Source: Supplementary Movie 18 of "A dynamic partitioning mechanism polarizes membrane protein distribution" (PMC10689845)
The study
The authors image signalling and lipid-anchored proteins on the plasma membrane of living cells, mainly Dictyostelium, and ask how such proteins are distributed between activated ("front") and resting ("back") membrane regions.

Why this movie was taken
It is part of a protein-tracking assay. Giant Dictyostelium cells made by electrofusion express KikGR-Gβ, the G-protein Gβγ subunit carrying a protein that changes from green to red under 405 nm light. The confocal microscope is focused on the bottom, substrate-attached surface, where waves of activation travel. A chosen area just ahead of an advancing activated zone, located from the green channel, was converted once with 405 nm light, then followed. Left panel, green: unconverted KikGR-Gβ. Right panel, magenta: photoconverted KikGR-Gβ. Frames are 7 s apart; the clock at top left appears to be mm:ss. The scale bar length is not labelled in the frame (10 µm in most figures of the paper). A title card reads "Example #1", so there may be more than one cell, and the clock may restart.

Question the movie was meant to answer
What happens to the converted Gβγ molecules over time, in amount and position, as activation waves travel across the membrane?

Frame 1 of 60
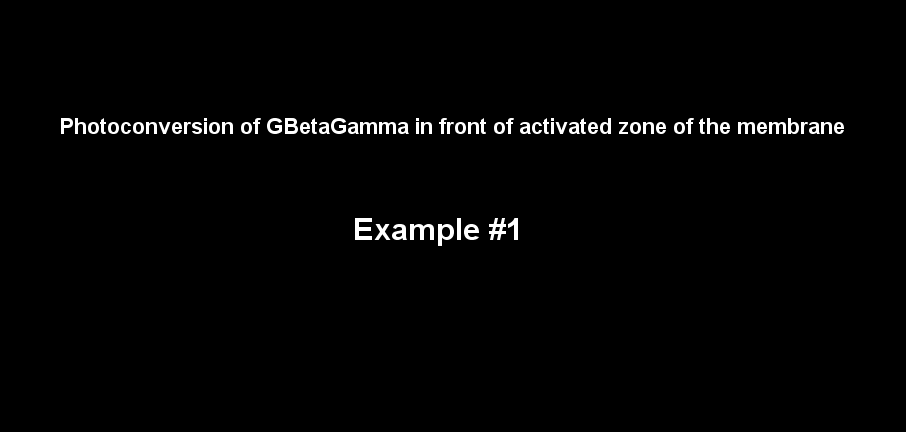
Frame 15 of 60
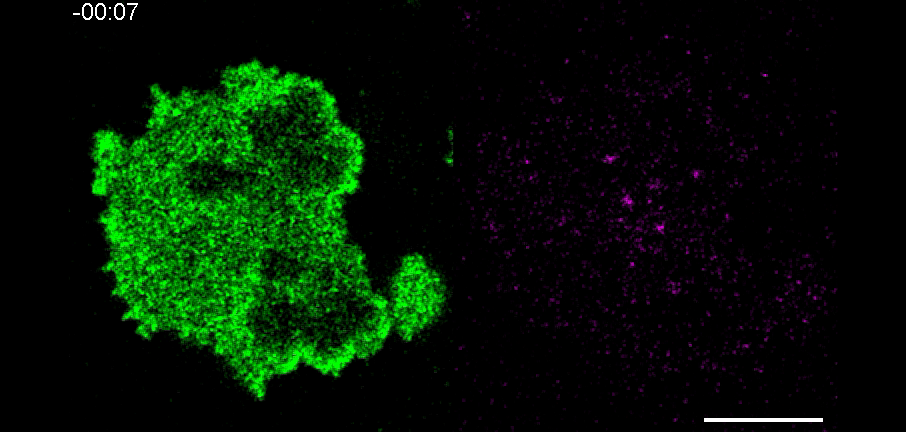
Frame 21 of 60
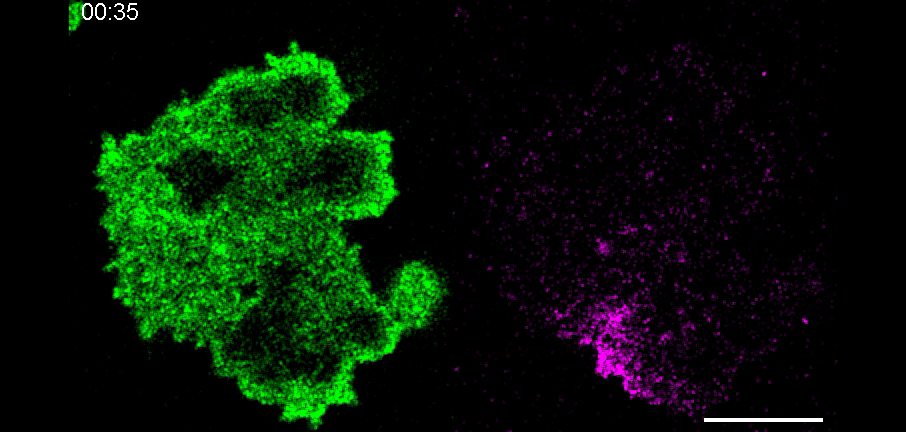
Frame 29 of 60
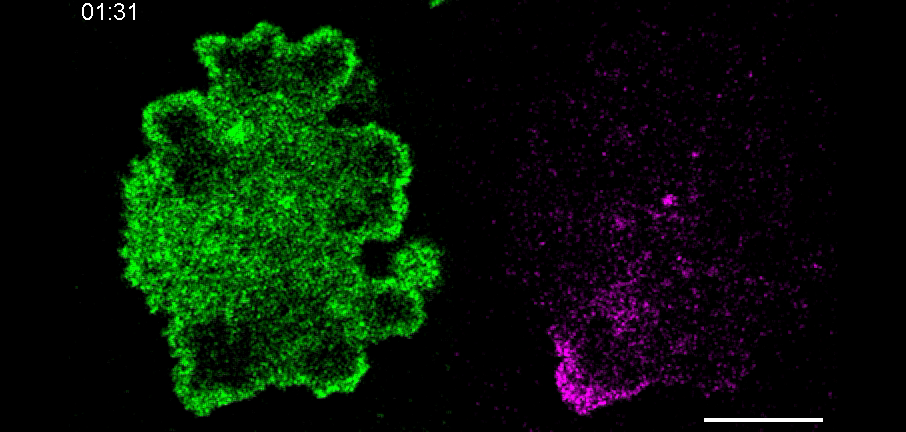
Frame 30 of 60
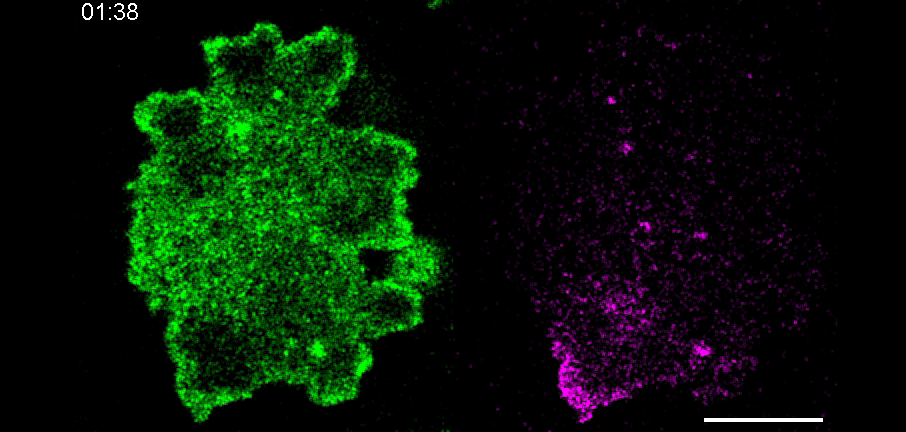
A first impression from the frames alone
An interior zone deepens in place for more than a minute before reaching the edge. Seen: a faint interior patch at -00:07 becomes a sharp, dark, compact zone by 00:21 and moves little through about 00:56. It turns irregular by 01:10, and at 01:31 a depleted area extends into a new lobe while the older part fades. Established: excitable waves usually propagate or die, although pinned or standing patches are possible in excitable systems. Inference: activation may be held in a stalled state by surrounding inhibition or by high density of back proteins, then break out. Membrane raised over an organelle or cup is an alternative for the static phase.

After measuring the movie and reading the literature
Signalling patch sits still before reaching cell edge
In one giant amoeba, an inner patch of the underside that had lost a resting-state protein stayed almost in place for over a minute, but the paper already marks it as an active zone, what holds it was not tested, and its apparent breakout falls across a jump in the movie.

What cannot be shown comes first. This cell carries no front marker, actin label or membrane dye, so the activity of the patch and the flatness of its membrane are untested here, and no experiment tests why it stalls. Everything below concerns one patch in one cell.

On the underside of giant Dictyostelium cells, active zones appear as dark areas depleted of the resting-state protein Gβγ. One such zone is seen to stay inside the cell for over a minute. Its core falls from 36 to 12 grey levels between -7 and 28 s, stays low to 84 s, then refills to 50-55. Its boundaries drift at most about 1.6 µm/min over 7-63 s, if the bar is 10 µm. The core stops deepening by about 21 s. Nor is it a new island: at -7 s a half-depleted bridge joins it to the upper-right zone and then fills. Fragmentation of a larger zone fits better.

The breakout is poorly sampled. Between frames 28 and 29 correlation drops to 0.52, against 0.62-0.75 even for three-frame lags elsewhere, a rigid shift does not repair it, and the lower zone jumps at the same step. Unrecorded time or a field shift is likely. Part of the approach was the cell edge retracting.

Indirect evidence favours active membrane. Gβγ is 0.26 of back level in PIP3-rich zones of Movie 2, close to 0.20-0.33 here, while cAR1 in Movie 6 is 0.99. Against this, cAR1 falls as low as 0.77 in interior patches, so modest geometric dimming occurs, though far short of the loss here.

Long-lived interior zones are not unusual, but constant size is not repeated. One PIP3-rich patch in Movie 1 keeps its centre for 119 s while growing about fivefold. The second cell of this movie has an interior zone for 105 s that mostly grows, then shrinks. One zone in Movie 17 persists and joins the margin, by eye. An automated count failed its positive control and is not used.

The paper displays this cell in Fig. 4d and paints the patch as front at 5 of 5 times; Supplementary Fig. 10b does the same for the second cell. I found no comment on dwell. The nearest opened work is the stalled-wave model of macropinocytic cups, with patch splitting also described. A shallow cup is the main rival, suggested by small dark holes at the rim.

I conclude that this is a single new example of a known kind; a PIP3 sensor and membrane dye on continuous frames would separate patch from cup.

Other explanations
1. Stalled macropinocytic cup or partly raised active membrane, ~22%. For: compact shape, near-background core, small round dark holes at the rim at 49-63 s, published stalled-wave model, cAR1 down to 0.77 in some interior patches. Against: no closure or internalised ring seen. Test needed: 3D or membrane dye; not available. May coexist with the best explanation.
2. Membrane raised over an organelle without signalling, ~5%. Against: starts joined to another front zone; Gβγ ratio matches PIP3 zones. Not excluded.
3. Stall held by inhibition or back-protein density, then breakout: untested. The ring brightens (131 to 158), but that does not show cause and the transition is not sampled.
4. The abrupt breakout is a frame gap or field shift, ~80%: checks. A true synchronous fast event is not excluded.
5. Bleaching or focus drift of the whole cell: rejected; neighbouring back membrane stays bright.

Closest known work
Nearest, opened in passages: PMC7616836, stalled-wave model, in which PIP3 domains expand, slow and stop while actin continues at the rim. Same: a front domain that stalls. Differs: cups seen in 3D to closure; here a ventral Gβγ shadow, no closure seen.
PMC5154761 (opened, passages): PIP3/Ras patches in Dictyostelium, cups mostly arising by splitting (62%, n = 152), basal waves also generally by splitting, ruffles persisting for prolonged periods. Same: fragmentation and persistence. Differs: actin/PIP3 readouts.
PMC6413885 (opened, passages): waves in giant cells, conditions for wave stopping. Differs: no single stalled ventral patch found in passages read.
PMC8479871 (opened, passages): PIP3 waves pinned at the contact perimeter under actin inhibition. Differs: this patch is several µm inside.
PMC11079865: listing only.
What is left as new: one ventral example seen through Gβγ depletion. A recalled paper on travelling and standing cortical waves did not come up; lead only.

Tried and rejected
Automated count of interior front patches in Movies 1, 2 and 6 found 2, 0 and 4 tracks of 8 or more frames, but it missed the visible Movie 1 patch at frames 1-18, so its positive control failed and counts are not used; only Movie 6's in/ring ratios are quoted. Before 28 s automatic tracking merges this patch with the bridge and right zone (18.7-28.2 µm²), so probes and line profiles were used. Tracking of Movie 17 example 2 failed at frames 39-46, so that repeat is by eye plus frames 47-51. A 'darker than other front zones, hence lifted' test was inconclusive: the bottom zone is equally dark. Movie 1 whole-frame ratio (0.66) mixes cells and is not used. Example 2's 53-to-54 jump is largely a 14-px shift (correlation 0.82), unlike 28 to 29.

